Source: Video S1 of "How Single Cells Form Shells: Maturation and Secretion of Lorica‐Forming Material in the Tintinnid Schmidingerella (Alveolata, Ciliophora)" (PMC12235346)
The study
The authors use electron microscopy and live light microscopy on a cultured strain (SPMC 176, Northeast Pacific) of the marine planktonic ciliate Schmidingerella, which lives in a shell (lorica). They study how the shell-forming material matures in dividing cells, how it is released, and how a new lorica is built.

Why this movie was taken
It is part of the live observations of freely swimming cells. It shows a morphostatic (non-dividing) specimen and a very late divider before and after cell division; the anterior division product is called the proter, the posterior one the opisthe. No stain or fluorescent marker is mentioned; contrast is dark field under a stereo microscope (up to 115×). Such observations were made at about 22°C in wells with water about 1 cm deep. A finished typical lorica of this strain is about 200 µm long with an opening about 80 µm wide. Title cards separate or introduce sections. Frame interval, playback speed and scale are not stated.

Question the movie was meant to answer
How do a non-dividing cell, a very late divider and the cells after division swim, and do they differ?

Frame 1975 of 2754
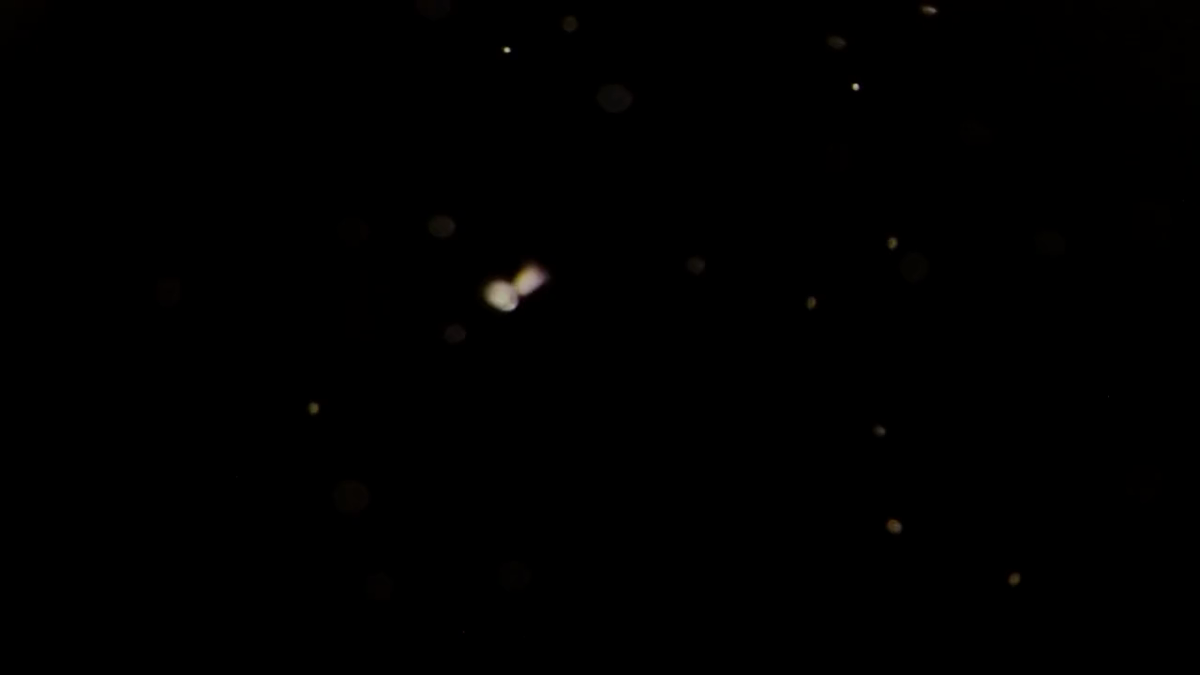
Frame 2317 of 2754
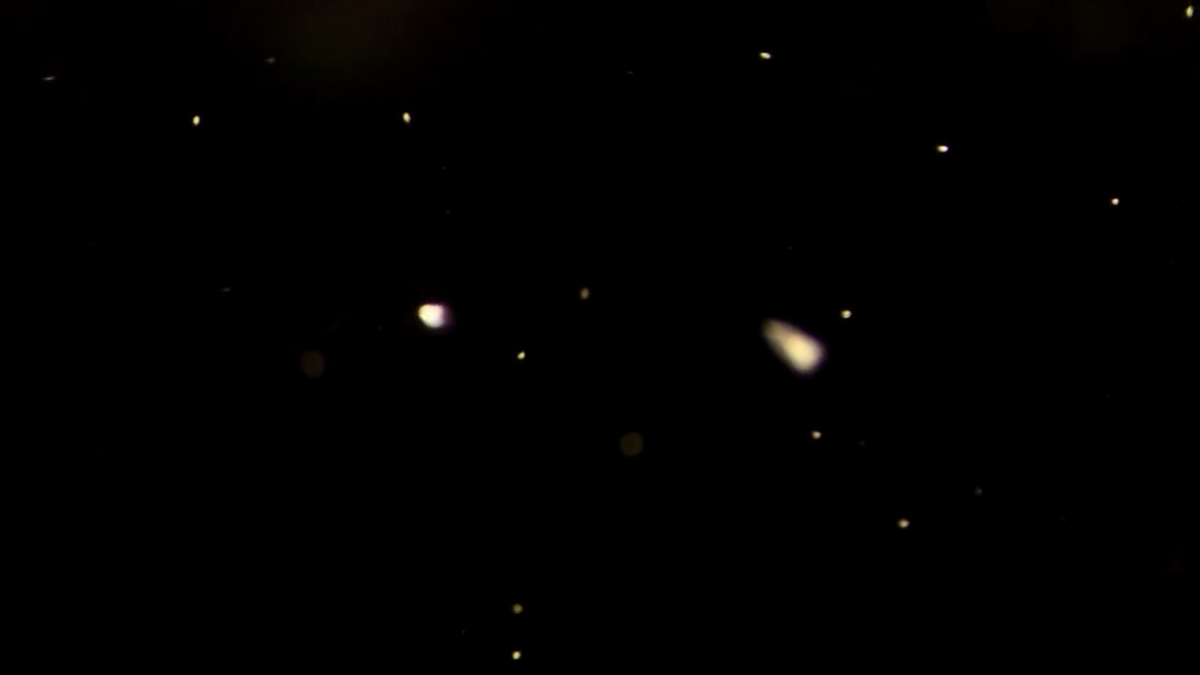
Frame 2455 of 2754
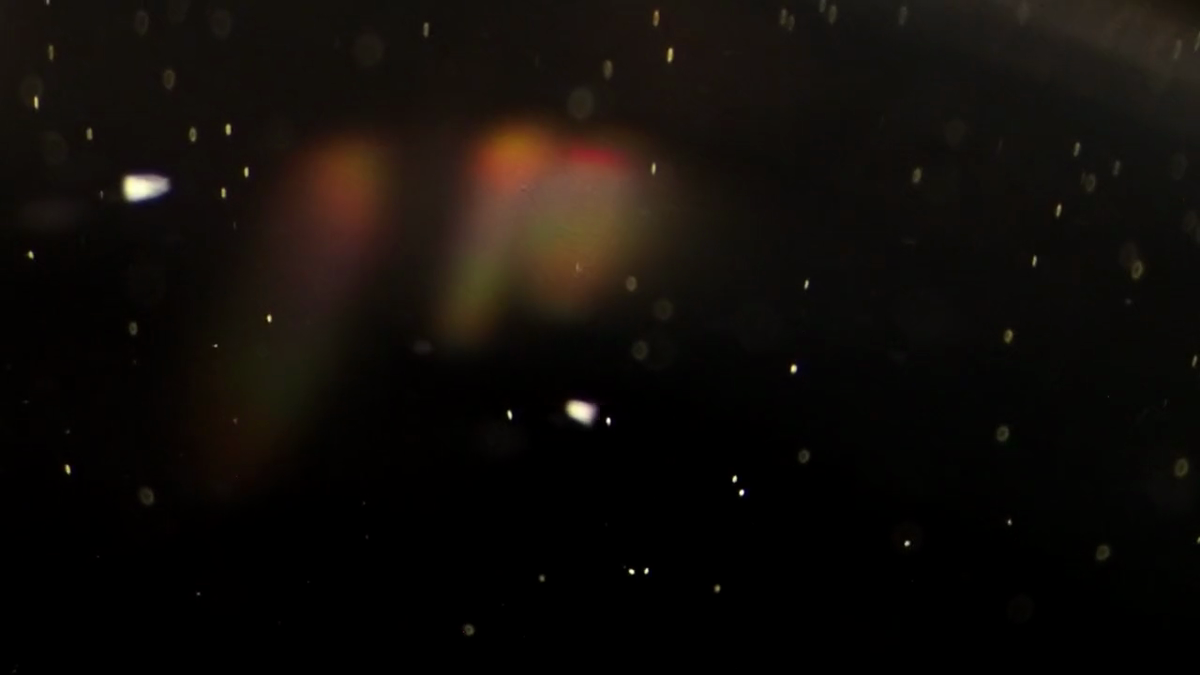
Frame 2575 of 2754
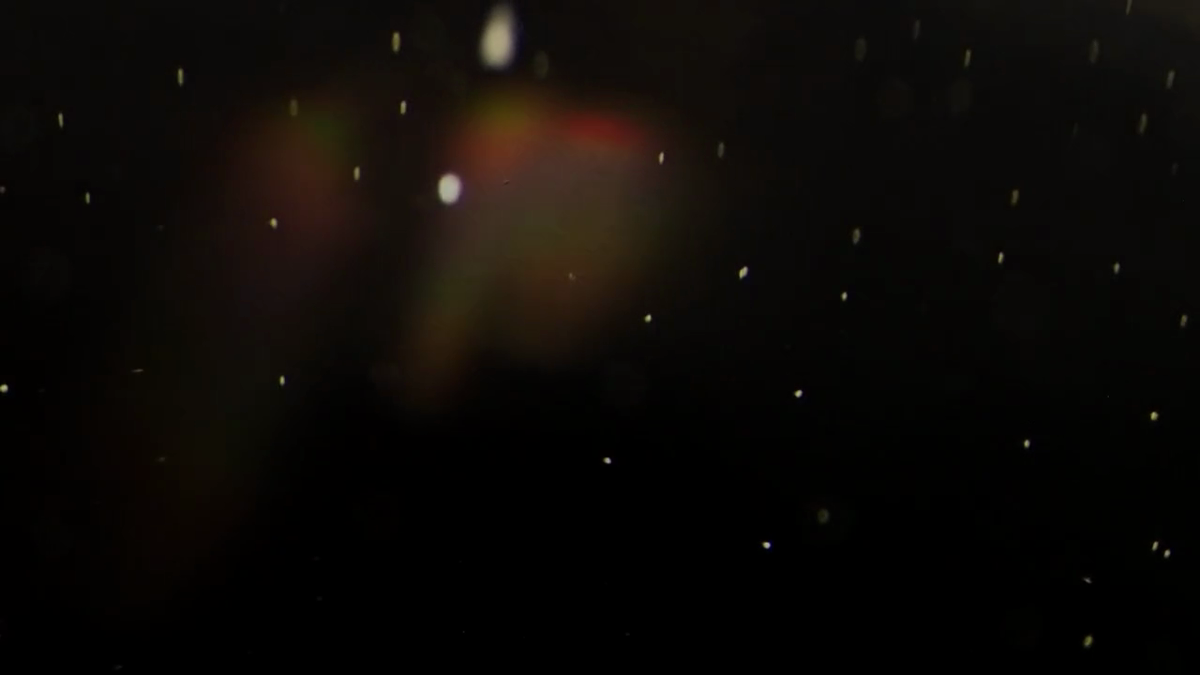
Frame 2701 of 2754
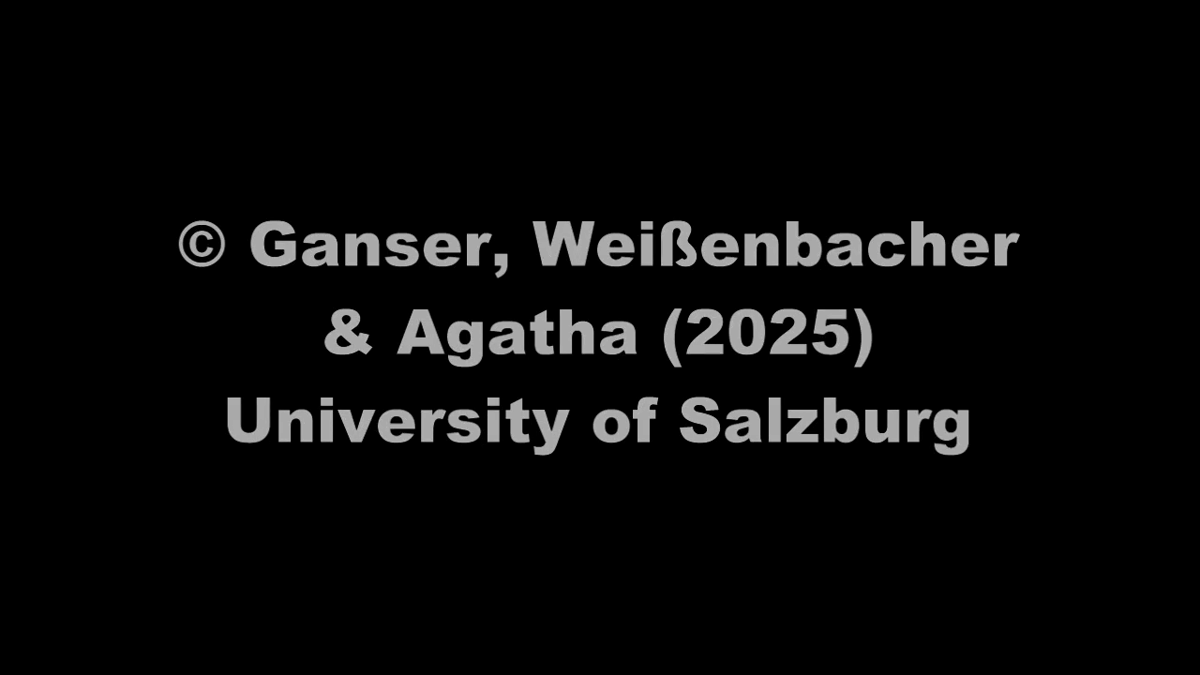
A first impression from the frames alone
A freshly divided opisthe retreats tail-first with its shell after a near-contact. My frame-by-frame notes record an opening-first approach until the lorica opening almost touches the proter. The cell then moves about two lorica lengths with the pointed end leading in about 15 frames, more than twice its approach speed, and afterwards takes a new heading. Nearby particles hardly move, so the cell itself reversed. Ciliate avoidance reactions are established knowledge. That the new membranelle zone reversed or redirected its beat, and that contact triggered it, is inference. It matters because the opisthe's oral apparatus was built during this division and already seems able to drive fast backward swimming while the cell is loaded with a shell.

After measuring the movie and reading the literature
Shelled daughter cell backs away after near-contact
In one filmed encounter, a shelled ciliate that had recently divided nearly touched its sister, backed away tail-first for two to three shell lengths and left on a new course, but it also made shorter reversals while its sister was far away, so touch is not shown to be the cause.

Contact as the trigger is not established: there is one near-contact in one pair, and a chance test leaves coincidence at 9-18%. The cilia are unresolved and no matched non-divider was touched.

Tintinnids swim with the mouth end, at the shell opening, in front. The first reader noticed the shelled daughter back off tail-first after nearly meeting its naked sister. The tracks confirm this one event. Over frames 2596-2636 the shelled cell swims opening first at about 15-18 px per 5 frames and the projected gap shrinks to 5 px. It stops, runs tail-first at 31, 56, 34 and 24 px per 5 frames, about 145 px or two to three shell lengths, swings its axis and leaves on a new heading. Matched particles within 300 px shift by a median of 0.7-3.3 px per interval, so the stage or bulk water did not carry it. Speed peaks as the gap widens, which argues against a push by the sister, though flow within 100 px was not measured at that moment.

The cause is less firm. Of four scored reversals of this cell, three begin with the sister 187-368 px away, and it also returns tail-first at the left edge of the frame, more than 600 px from her. The encounter bout is the longest and fastest of the four and starts within one sampled interval of the closest approach. That makes a trigger plausible, about even odds, and no more. The sister's rear faced the opening, judged from her dark fringe and later course. Depth is unknown.

Identity also has a limit: cuts near 2440 and 2566 interrupt the track, so calling the shelled cell the opisthe afterwards is a reasonable inference.

The paper describes abrupt stops and turns in non-dividers and back-and-forth swimming in late dividers and proters, and says the opisthe's membranelles grow vigorous before separation. The freed opisthe's swimming is not described in the passages read, and Figures 7, 8, 10 and 11 do not show it. The nearest record is another tintinnid that twitches back on obstacles. Tintinnid mouth-end cilia are said to allow backward propulsion, and Paramecium shows the manoeuvre both with and without contact.

What remains is a tracked example: one shell-carrying daughter reversing at more than twice its approach speed after division. Whether young opisthes differ from non-dividers is untested, and the non-divider clips were inconclusive. Touching opisthes of known age and non-dividers with a fine probe, against each cell's spontaneous reversal rate, would decide it.

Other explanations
Spontaneous reversal that happened to fall at the near-contact (about 40%): supported by 3 of 4 scored bouts without the proter near and by a chance probability of 9-18%; weakened by the tight timing and larger size of this bout.
Passive push by the proter's current (about 5%): the proter swims off with its rear towards the opisthe; but speed rises from 31 to 56 px while the gap grows from 37 to 164 px, and matched particles move little. Flow within about 100 px was not measured at peak speed, so it is not fully excluded.
Stalk contraction alone (about 3%): it could draw the cell into the shell but should not carry the shell about 140 px (inference).
Stage shift, drift or splice (under 2%): particles stay in place.
End-over-end rotation while drifting (under 2%): the outline stays elongated and moves along its axis in 2641-2651 before swinging.

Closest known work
Nearest, PMC6055699 (opened by keyword): the tintinnid Tintinnopsis everta "twitches back on obstacles". Same kind of behaviour in a loricate tintinnid. Left as new: one tracked instance, with speed and path, in a recently divided Schmidingerella meeting its sister.
PMC12235346 (opened): back-and-forth swimming in dividers and proters of this strain; not the freed opisthe.
PMC7384128 (opened by keyword): the adoral zone allows a switch to forward and backward propulsion, citing Fenchel and Jonsson 1988; no post-division observation.
PMC10206458 (opened by keyword): Paramecium backs, turns and resumes; only about 10% of obstacle contacts trigger it and it also occurs spontaneously. Different ciliate; shows why a base rate is needed.
PMC8208649 (abstract only): review of the avoiding reaction.
PMC11853588 (keyword search) had no match on swimming; PMC6736674 had no mention of backward swimming in the passage returned.

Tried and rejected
Drift or stage movement as the cause: rejected by particle matching.
Contact as the only setting for reversal: rejected, 3 of 4 scored bouts occur without it. The same onsets appear at thresholds of 8, 15 and 20 px.
Not scored: 19 of 86 intervals, where orientation was poor or the cell was clipped. They include 2506, 2511 and 2536, where the cell returns tip-first at the frame edge; adding these would raise the spontaneous rate. One more backward reading at 2296 (24 px) was dropped because the outline was nearly round.
Near particles at 2356-2366: only one match, about 295 px away, so for the second interval of that bout drift is poorly controlled; the first (2351-2356) has six matches.
Non-divider control, inconclusive: in the second morphostatic clip the turns viewed are opening-first pivots. In the first, the cell seems to slip tip-first about 50 px against a blurred clump at 251-261, with the clump partly masked and the stage moving. Frames 311-551 closely repeat the coordinates of 71-306 and were not counted again. So a difference between opisthe and non-divider is neither shown nor excluded.
A check's script failed; its particle part was rerun in a check, its background-shift part was replaced by a check.

